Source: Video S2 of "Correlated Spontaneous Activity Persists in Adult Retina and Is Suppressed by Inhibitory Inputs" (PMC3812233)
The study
The authors use patch-clamp recording and calcium imaging in wholemount retinas of wild-type C57BL/6J mice to ask what becomes, in adulthood, of the circuitry behind the spontaneous activity of the developing retina, and what part inhibitory transmission plays.

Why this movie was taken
It shows the ganglion cell layer of a P47 retina, the same preparation as a control movie taken without drugs. Here the bath contains SST: strychnine (glycine receptor blocker), SR-95531 (GABA-A blocker) and TPMPA (GABA-C blocker). Cells were bolus-loaded with the calcium dye Oregon Green 488 BAPTA-1 AM (green, brighter when calcium rises). Single panel of raw epifluorescence, not ΔF/F; the label says 100x. Calcium images were acquired at 24 frames per second, but this file has 2472 frames of which only about 495 are distinct, so many repeat. No clock or scale bar is visible in the frames supplied. Text at the start is an overlay.

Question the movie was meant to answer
With inhibitory receptors blocked, does calcium in these cells change over time, and if so, how are any changes arranged across the field?

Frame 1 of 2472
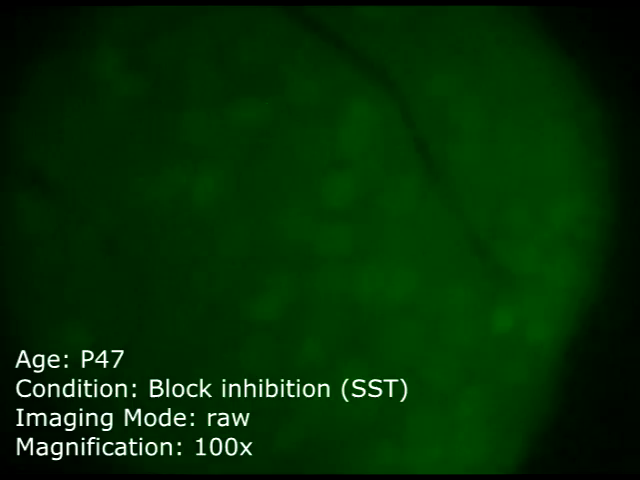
The ganglion cell layer of this adult retina holds retinal ganglion cells, the output neurons, alongside displaced amacrine cells. Bipolar cells excite them with glutamate, while amacrine cells release GABA and glycine onto ganglion cells, other amacrine cells and bipolar terminals, which limits how much glutamate is released and how far excitation spreads. In the developing mouse retina, cholinergic and later glutamatergic circuits generate spontaneous waves that fade around eye opening. By P47 that stage is long past, so the experiment asks whether excitatory circuitry still able to generate such activity persists, held in check by inhibition. Strychnine, SR-95531 and TPMPA remove glycine, GABA-A and GABA-C receptor signalling together, and spikes or strong depolarization should then admit calcium and brighten Oregon Green BAPTA-1.

For now the layer gives only a baseline. Somata stand out faintly as rounded patches, some brighter than their neighbours, but one raw frame cannot separate higher calcium from heavier dye loading or better focus, and the broad brightness gradient probably reflects illumination and tissue tilt. The dark branch-like strip crossing the layer is probably a superficial blood vessel, or possibly an axon bundle, that excludes dye. Whether any cell is active can be judged only from change against this state.

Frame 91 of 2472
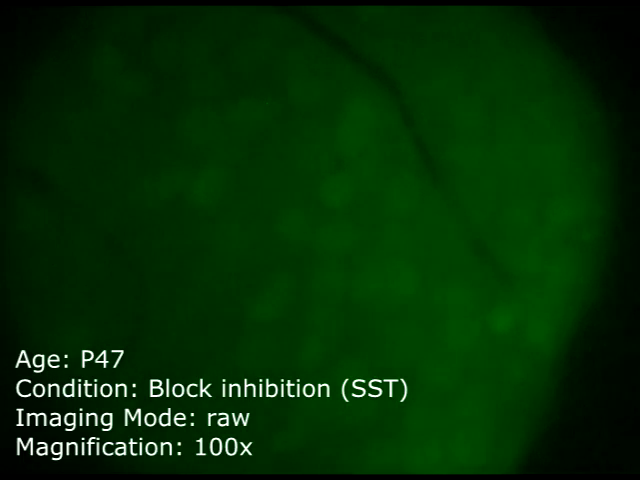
The ganglion cell layer stays almost quiet at the level this dye can report: no soma shows a sustained rise in Oregon Green BAPTA-1 signal, and no front of brightening crosses the layer. Diffuse signal wavers by only a few percent. In the last image it edges up by about 3%, near the end of the dark strip and beyond it but not on the far side, which is too small and brief to call an event. The bright soma near the strip's end, and its neighbour, remain brighter than most cells throughout, which favours steady differences in dye loading, focus or resting calcium over a transient caught in the first frame.

So losing glycine and GABA receptor signalling has not locked these cells into an obvious, continuous calcium oscillation. If the disinhibited circuit does generate events, they are probably separated by quiet intervals, but this stretch is too short to show that. Sparse spikes or subthreshold input could also go undetected, because each admits little calcium and out-of-focus fluorescence dilutes it.

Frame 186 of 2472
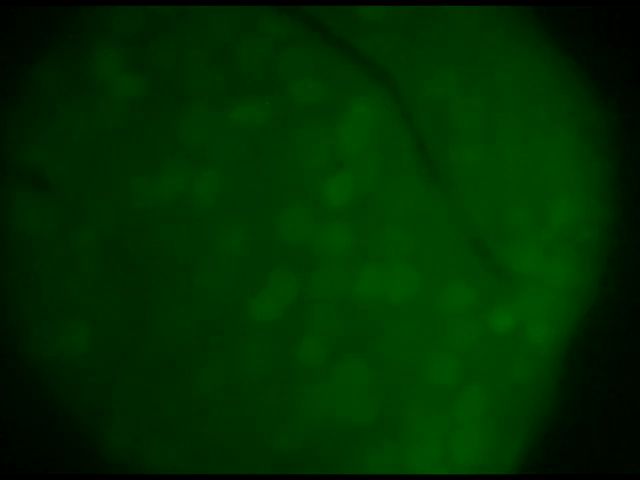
The disinhibited retina has now produced a large, population-wide calcium event from its quiet baseline. Oregon Green BAPTA-1 fluorescence rose by roughly half to three quarters over about five sampled images, then declined far more slowly. The rise was not quite simultaneous: one image in, tissue below the end of the dark strip had made over half of its rise while the far side had made under a third, and one image later they had nearly evened out. That order suggests excitation spread across the layer from near the strip's end, though the lag is shorter than one sampled image. The diffuse signal peaked first and was already fading while somata kept gaining contrast, including pairs and clusters barely visible before, which a lamp change would not produce.

The early diffuse component probably comes from dendrites and other processes in the inner plexiform layer, blurred below focus, with somatic calcium clearing later because cell bodies have less membrane for their volume. A plausible driver is a burst of glutamate from bipolar cells that amacrine feedback can no longer curtail, depolarizing many ganglion cells and displaced amacrine cells. One event cannot show whether this recurs.

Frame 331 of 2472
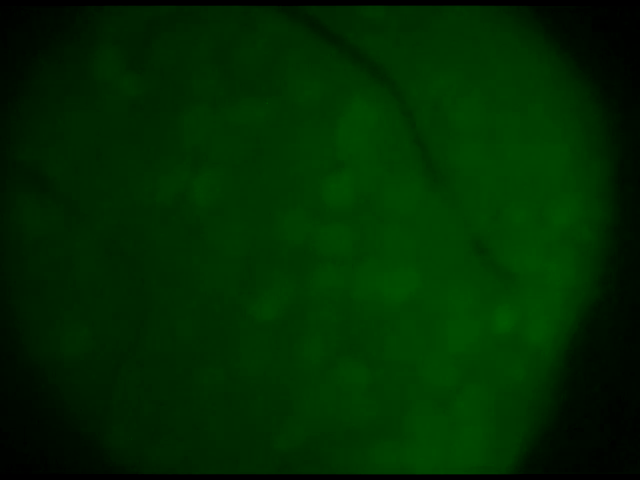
The ganglion cell layer recovers from its shared calcium event, and only in the last image does diffuse signal edge up again, by about 5%. Until then somata that stood out sink gradually towards the surrounding haze, but not in step: the large soma below the strip's end loses its extra signal sooner than most. In the elongated pair near the middle of the layer, both cells had gained and now lose a similar amount; one ends almost invisible and the other still faintly visible because their resting contrast differs. Unequal clearance elsewhere supports a real calcium response over a lamp change, though focus may contribute. The soma near the end of the dark strip was already bright at rest, so its persistence need not mean continuing activity.

Membrane calcium pumps, sodium-calcium exchange and uptake into the ER and mitochondria probably clear the load, with dye buffering slowing the visible decay. Recovery despite continued receptor block means something other than GABA-A, GABA-C or glycine receptor inhibition ends the event. Vesicle depletion at bipolar terminals or calcium-activated potassium currents are plausible brakes, and could also delay another burst, but this movie cannot distinguish them.

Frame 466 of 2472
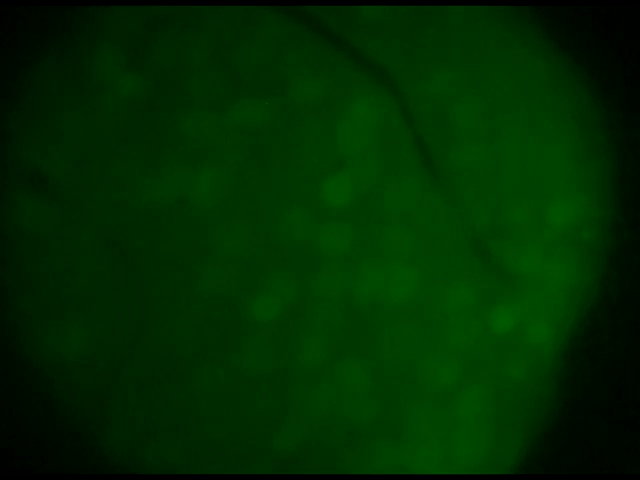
The disinhibited retina fires a second population-wide calcium event, so the first was not a one-off. From near baseline, Oregon Green BAPTA-1 signal rises by about half across the whole layer, then falls steadily. Again the diffuse signal, probably from processes in the inner plexiform layer, peaks and fades first, leaving somata standing out before they too dim. In the elongated pair, both cells brighten again by amounts like those of the first event and dim together, one ending fainter because it is fainter at rest. Responses that repeat cell by cell favour calcium entry over a lamp or focus change.

Recurrence after a quiet gap suggests that the excitatory network recharges, perhaps as bipolar terminals refill with vesicles or after-hyperpolarizing potassium currents decay, until enough drive builds to recruit the population again. The trigger remains unseen. This time the two sides of the field rise together to within a fraction of a sampled image, unlike the ordered start of the first event. The field spans only a few tens of cell bodies, so a fast wave, or one starting outside it, could still pass across it between images.

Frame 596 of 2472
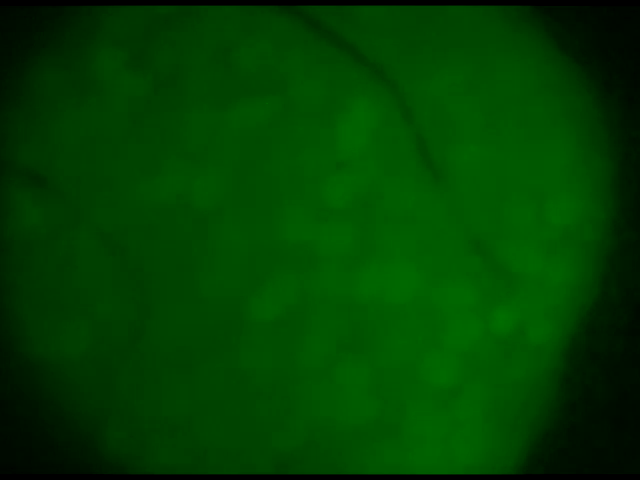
The disinhibited network has fired a third population-wide event, caught on its rise at roughly three quarters of its height. Somata first finish clearing calcium from the second event and settle into a quiet stretch. Oregon Green BAPTA-1 signal then makes most of its climb over two or three sampled images, whereas the earlier decline spread over many. This asymmetry fits a brief burst of calcium entry followed by slower extrusion and uptake.

The diffuse signal now dominates, as expected if processes in the inner plexiform layer load strongly at onset. Both cells of the elongated pair join again, and several somata near the end of the dark strip brighten, while the bright soma beside them loses much of its prominence. A simple lamp increase would have preserved its relative contrast, so its resting brightness probably reflects mainly loading or focus.

Three events separated by recovery suggest a repeating burst-and-refractory cycle, but its regularity remains unclear. Every part of the field has reached a similar fraction of its rise, so no wavefront shows here: either excitation crosses the field much faster than the sampling, or it arrives broadside from outside.

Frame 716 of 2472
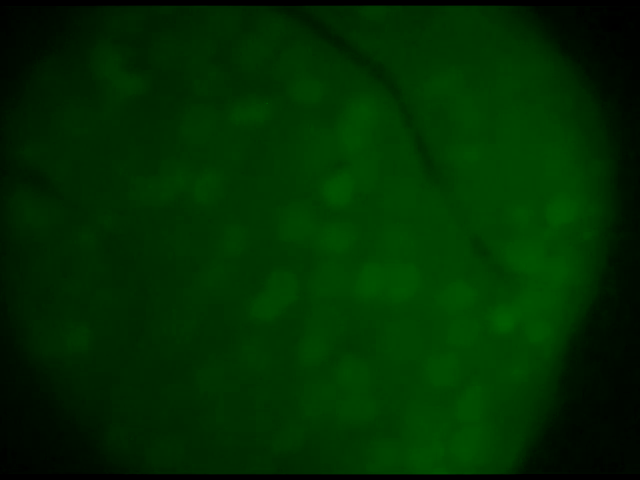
The third event has passed its peak and the ganglion cell layer is now clearing calcium, without a new burst. Diffuse signal peaks soon after the last note, while many somata, including those around the end of the dark strip, keep gaining contrast well into its decline. This lag supports the idea that fine processes load and clear first and cell bodies follow, because calcium must fill a larger volume there, although continued spiking could also prolong somatic entry.

As the diffuse signal falls, more somata emerge from it. The second cell of the elongated pair, barely distinct at onset, now stands out beside its partner, partly because the surrounding haze has faded but also because its own signal exceeds its surroundings by about twice as much as before the burst. Recovery is incomplete, but its repeated form suggests each burst ends through a similar intrinsic or synaptic brake, still unidentified.

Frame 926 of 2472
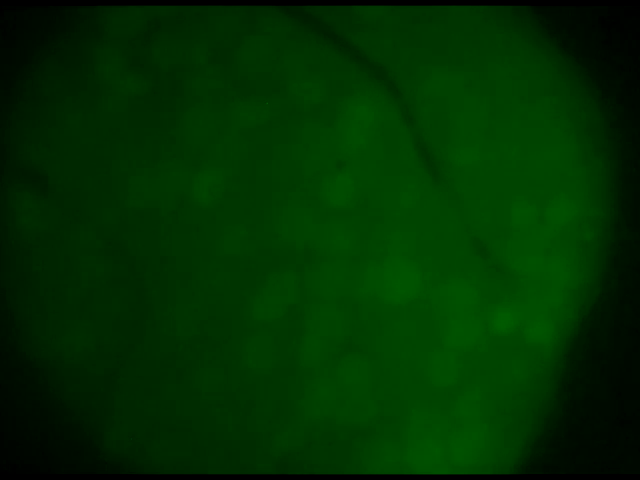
The ganglion cell layer clears most of its third calcium event, but the return to baseline is interrupted by several small diffuse rises of about 4–12%, each brief, before Oregon Green BAPTA-1 signal creeps up again at the end. The two clearest briefly dilute the somata's relative contrast, as haze from added calcium in processes would and a brighter lamp would not. They probably are small, incompletely built events, in which bipolar glutamate release starts but the population is not driven hard.

Meanwhile somata sink: both cells of the elongated pair become faint. In the side-by-side pair near the strip's end, one cell loses its extra signal while its partner stays about as distinct as before.

The final creep takes more than one sampled image and reaches about 10% on both sides of the field, so it is not confined to a subset of somata. It may be the foot of a fourth event or another small rise of the same kind. The dark strip's changing sharpness shows focus also shifts. If these rises are calcium entry, recruitment after a large burst need not be abrupt or complete, perhaps because many terminals are still partly depleted.

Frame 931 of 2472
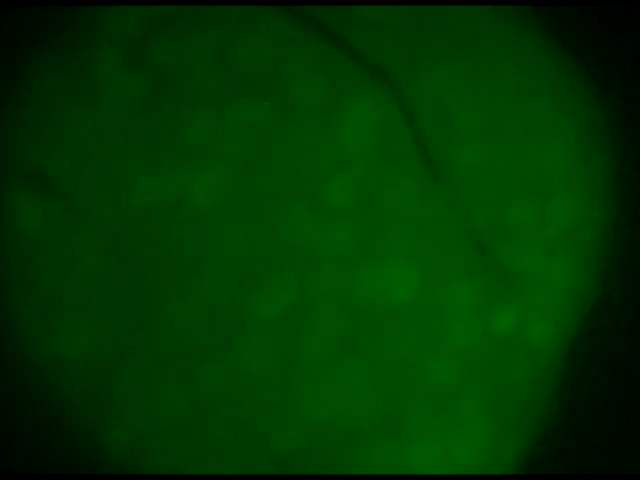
The fourth event now takes hold, so the earlier slow brightening was probably its foot, but it recruits the layer unevenly. Over one sampled image, Oregon Green BAPTA-1 signal jumps most on the side of the field away from the dark strip, to roughly 40% above the pre-event level in its lower part, while the tissue beyond the strip, already brighter, gains little more than a tenth. A brighter lamp would have added most where the tissue was already bright, so this pattern favours calcium entry.

The rise is mainly diffuse. The elongated pair brightens only modestly against the rising haze, as expected if processes in the inner plexiform layer load before somata.

The foot was similar on both sides of the field and the jump is concentrated on the far side, so the order does not show excitation spreading from the strip's end. The gradient is better read as unequal recruitment: the burst may be centred on or beyond the far side and weaken towards the strip, perhaps where terminals have recovered less. Where it started is not visible.

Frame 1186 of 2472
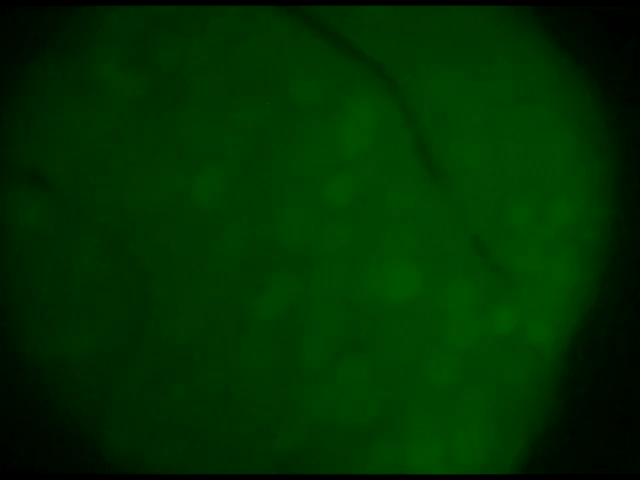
The disinhibited layer has cleared its fourth calcium event and is entering a fifth. The diffuse Oregon Green BAPTA-1 signal falls first, so both cells of the elongated pair stand out briefly, then dim, the one that is fainter at rest becoming almost invisible. During this recovery a small rise, about 10% beyond the dark strip and only 2–3% on the far side, runs opposite to the fourth event. Tissue that took little part in that burst may have been less refractory, so it could respond soon afterwards, but a single pair of events cannot establish this.

After a quiet trough, diffuse signal rises sharply in the last image, most on the upper far side, where it is already up by about a quarter, and least near the strip's end and beyond it. The fifth event therefore begins away from the strip. Synaptic drive has probably rebuilt enough for a local group of bipolar cells to release glutamate together and recruit neighbours.

The bright soma beside the strip's end loses prominence as haze rises, and the strip changes sharpness, so focus contributes, but a focus shift would not so neatly favour one side.

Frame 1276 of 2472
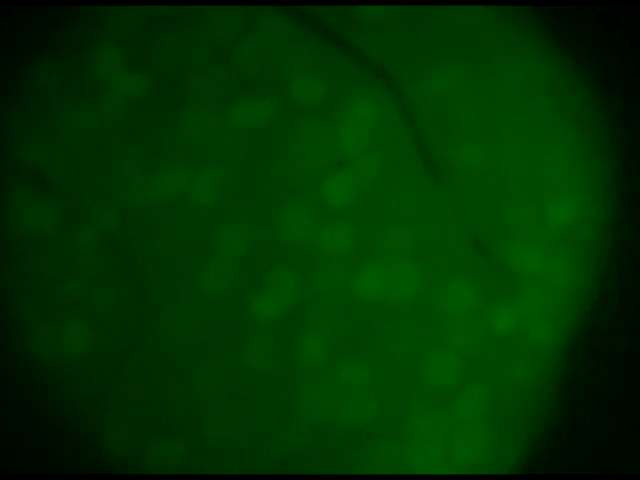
The disinhibited retina has now fired its fifth population-wide event, one of its largest, confirming that the rise in the last note was its start. Oregon Green BAPTA-1 signal climbs by 50–85% within two or three sampled images, then declines over many. The side away from the dark strip reaches half of its rise first and the tissue beyond the strip last, about two file frames later, so excitation appears to sweep across the layer from the upper far side towards the strip. The lag is shorter than one image, so its speed is uncertain.

The diffuse signal has now lost most of its burst height, yet many somata hold clear extra signal, including both cells of the elongated pair. This is the clearest sign so far that cell bodies clear calcium later than the processes probably giving the haze.

Participation is broad but unequal. In the side-by-side pair, the cell less distinct before the burst more than doubles its contrast and now exceeds its partner, which was bright beforehand and gains little. The partner may be heavily loaded but weakly driven, since a focus shift alone should not favour one neighbour so strongly.

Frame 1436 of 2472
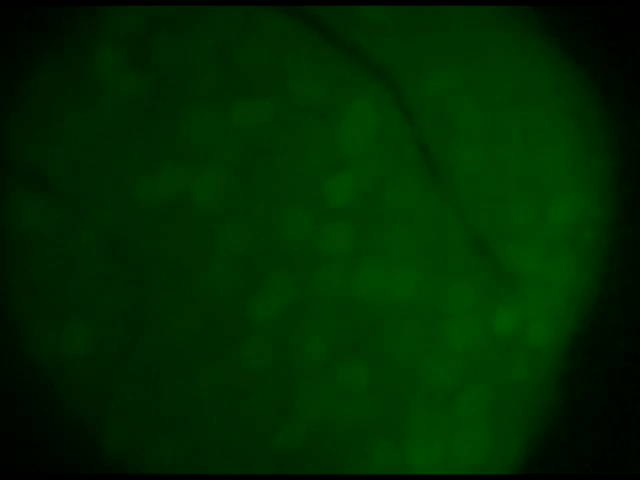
The ganglion cell layer is in the recovery phase of its fifth event, and no large burst takes hold. Diffuse Oregon Green BAPTA-1 signal keeps falling, apart from one brief, field-wide rise of about 5–9% part-way through that dilutes somatic contrast as added haze would. Many somata sink towards the haze. Clearance is uneven: the large soma below the strip's end loses most of its extra signal early, while two cells above the side-by-side pair stay distinct. Cell differences in calcium load, extrusion or buffering probably contribute, although the strip's changing sharpness shows that focus also shifts.

Of the side-by-side cells, the one that gained most in the burst fades by about half, while its partner changes little. This fits the partner being steadily loaded and weakly driven, though residual calcium cannot be excluded. Both elongated-pair cells end faint, having lost similar amounts. The soma beside the strip's end regains prominence as the others dim, again favouring steady loading.

The network is probably still mostly refractory, or its excitatory drive is rebuilding below what this dye detects; the brief rise may be a local or weak attempt to fire.

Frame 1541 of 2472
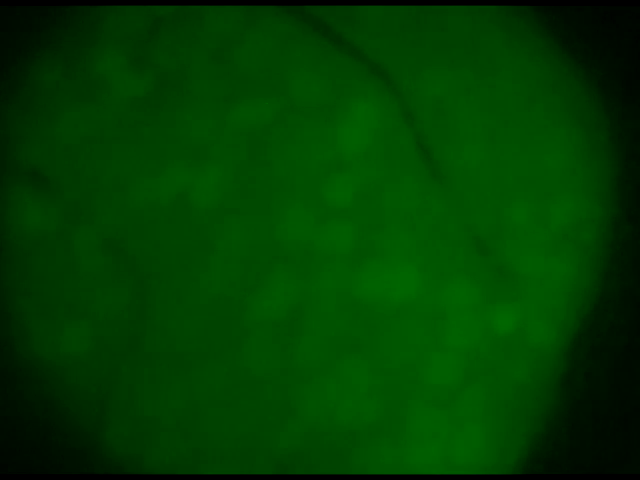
The disinhibited retina first fires a small event, then its sixth large one, caught on its rise at about 85% of its height. Soon after the last note Oregon Green BAPTA-1 signal rises by about 20% across the whole field, far side included, and decays within a few images. Diffuse signal dilutes somatic contrast and few somata gain lasting signal, so this is probably a weak burst that loads fine processes but little reaches cell bodies. It is not counted in the numbering of full events here, but it shows that recruitment can be field-wide yet weak, perhaps because many bipolar terminals were still depleted.

The sixth event follows after a short trough. The upper far side leads and the tissue below the strip's end lags, by about half a sampled image, so spread across the layer is likely but only just resolved.

The full burst is again mostly diffuse, swallowing much of the elongated pair's contrast, while the side-by-side cells and the large soma below the strip's end brighten. A faint branching shadow on the far side now shows against the haze, which fits much of that light coming from processes beneath a dye-poor vessel or axon bundle.

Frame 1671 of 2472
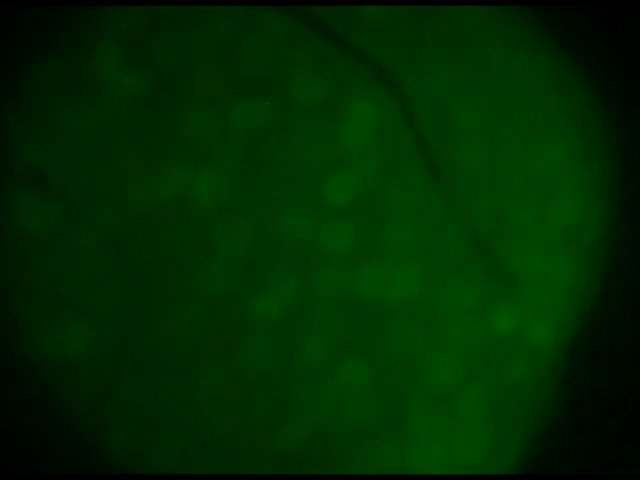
The disinhibited ganglion cell layer is clearing its sixth calcium event, and no new burst interrupts the recovery. Many somata hold or gain contrast just after the last note while the haze is still high, so that note probably caught the event before somatic calcium had begun to clear. The Oregon Green BAPTA-1 signal then drops fairly steeply and afterwards more slowly, as expected when pumps and exchangers remove calcium fastest while its concentration is high, with slower release from buffers and mitochondria perhaps stretching the tail.

Both cells of the elongated pair stand out strongly as the haze thins, then dim together, the one fainter at rest ending fainter. The large soma below the strip's end recedes sooner, whereas the soma beside that end and its neighbour grow more distinct against the dimming surroundings, which fits steady dye loading. The far-side shadow disappears with the haze, supporting the idea that it was backlit by active processes below. The brake that ends each burst evidently still works under receptor block.

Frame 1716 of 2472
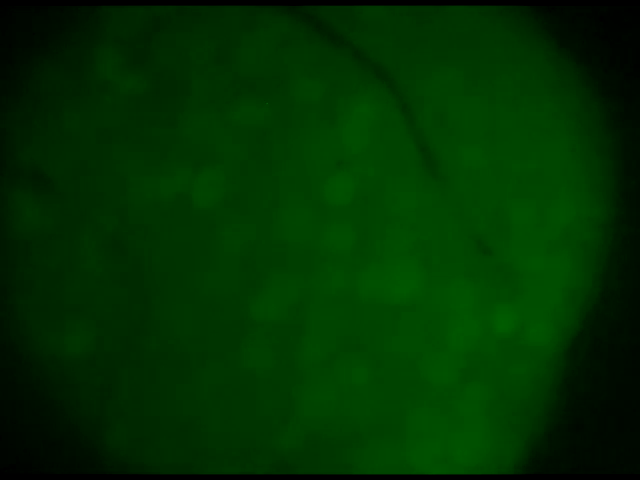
The disinhibited retina appears to be entering a seventh population-wide event. Somata keep sinking slowly as calcium clears from the sixth, then Oregon Green BAPTA-1 signal rises by about 8–9% below the end of the dark strip, and only about 2% on the upper far side, one sampled image before haze rises across the whole layer. Excitation therefore probably starts near or beyond the strip's end and spreads away from it, the reverse of the order in the fifth and sixth events. A lamp fluctuation would not have this order, though the strip's changing sharpness means focus also shifts.

As before, the rise is mainly diffuse, probably from processes in the inner plexiform layer, and it swallows many somata, including much of the elongated pair. One side-by-side cell brightens while its partner blends into the haze.

This event follows the sixth after about 180 file frames, roughly half the gap between the third and fourth. With the weak event between the fifth and sixth, the cycle is clearly irregular, as expected if recovery from refractoriness permits another burst but variable glutamate release decides when and where it starts. How large this event becomes is not yet visible.

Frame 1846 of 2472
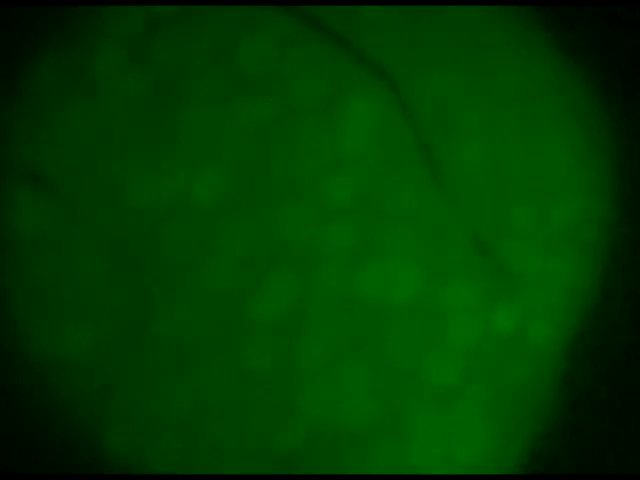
The disinhibited retina has ended its seventh event quickly and fired an eighth, larger one. The seventh was weak: Oregon Green BAPTA-1 signal peaked soon after the last note at about 20–30% above baseline, against 40–70% for the eighth, and lost half of that within two sampled images. As haze cleared, the elongated pair and other somata stood out, then dimmed. Signal stayed low with only minor fluctuations, one of them slightly stronger beyond the strip, before climbing across the whole layer within about two images. Tissue below the strip's end is slightly ahead, but the field rises too nearly together to establish an origin.

The eighth event follows unusually soon, about 130 file frames after the seventh began. A small burst probably depletes bipolar vesicles or recruits after-hyperpolarizing currents less, allowing earlier re-firing. The weak event before the sixth was also followed quickly, so two cases agree, which is still too few to establish that rule.

Both elongated-pair cells, the side-by-side cells and the large soma below the strip's end brighten amid strong haze. The far-side shadow sharpens again, supporting the idea that active processes beneath it light it from behind.

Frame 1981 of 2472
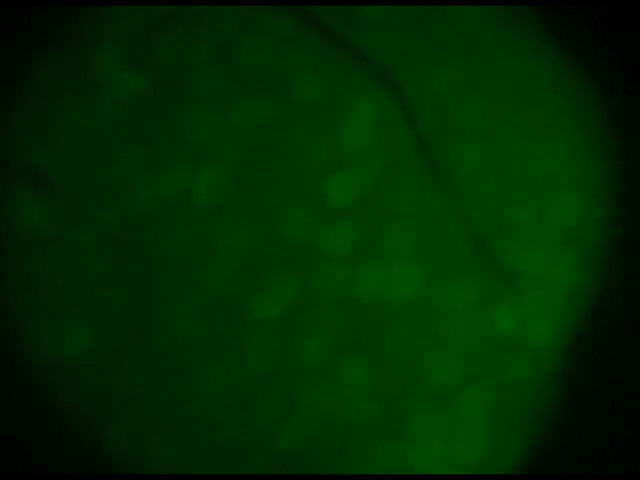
The disinhibited layer is clearing calcium from its eighth event, but a small secondary rise interrupts the recovery. Oregon Green BAPTA-1 haze stays high just after the last note, then drops steeply while somata gain contrast. About halfway through, diffuse signal rises again by 17–20% on the upper far side and only about 4% below the strip's end, then falls. Somatic contrast is diluted at that moment and recovers, so added signal from processes below is likelier than a lamp change. This looks like a local burst that did not fully recruit the layer.

Clearance remains cell-specific. The side-by-side cells hold their signal well and stay distinct, the large soma below the strip's end recedes early, and both elongated-pair cells fade, the one dimmer at rest remaining the fainter.

This decline lasts longer than the seventh's, supporting a larger calcium load. A renewed rise so soon after a large event argues against an absolute refractory period across the whole layer; perhaps some terminals recover early or were less depleted, and surrounding refractory tissue keeps the burst local.

The far-side shadow persists faintly as haze falls, so backlighting by active processes cannot be its whole explanation; focus probably contributes.

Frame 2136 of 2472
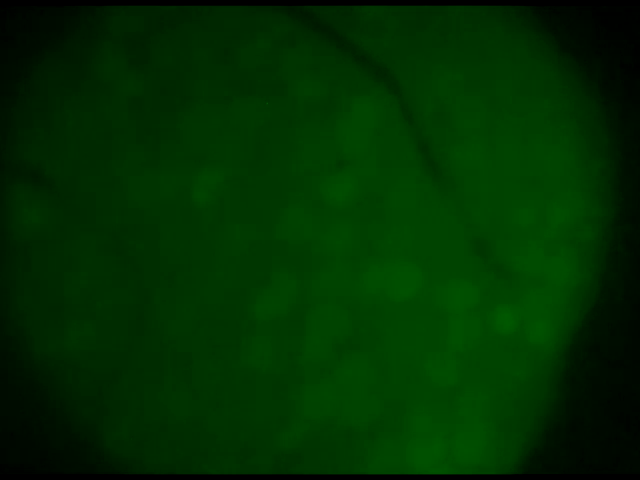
The disinhibited retina has fired a ninth event, and this time it is caught partway across the layer. Somata first finish clearing calcium from the eighth, and the layer then stays low apart from rises of a few percent, strongest near and beyond the strip. Oregon Green BAPTA-1 signal begins to climb in the lower part of the field, and one sampled image later it is up by about 20% on the lower far side but only 2–3% beyond the dark strip, grading smoothly between. Calcium entry is therefore sequential, as in a travelling wave moving from the far side towards the strip. A lamp or focus change would not grade this way.

The rise is diffuse and conspicuous where few somata are resolved, again pointing to processes below. In developing retina, glutamate spillover and gap junctions together carry waves between bipolar and amacrine cells (PMC4861735); similar coupling may carry this one, but the movie does not test it.

This gap is about twice that between the seventh and eighth events. A long pause after a large burst suits activity-dependent refractoriness, through vesicle depletion or after-hyperpolarization, but random triggering cannot be excluded. The starting side differs from the first and seventh events, so no fixed origin is supported.

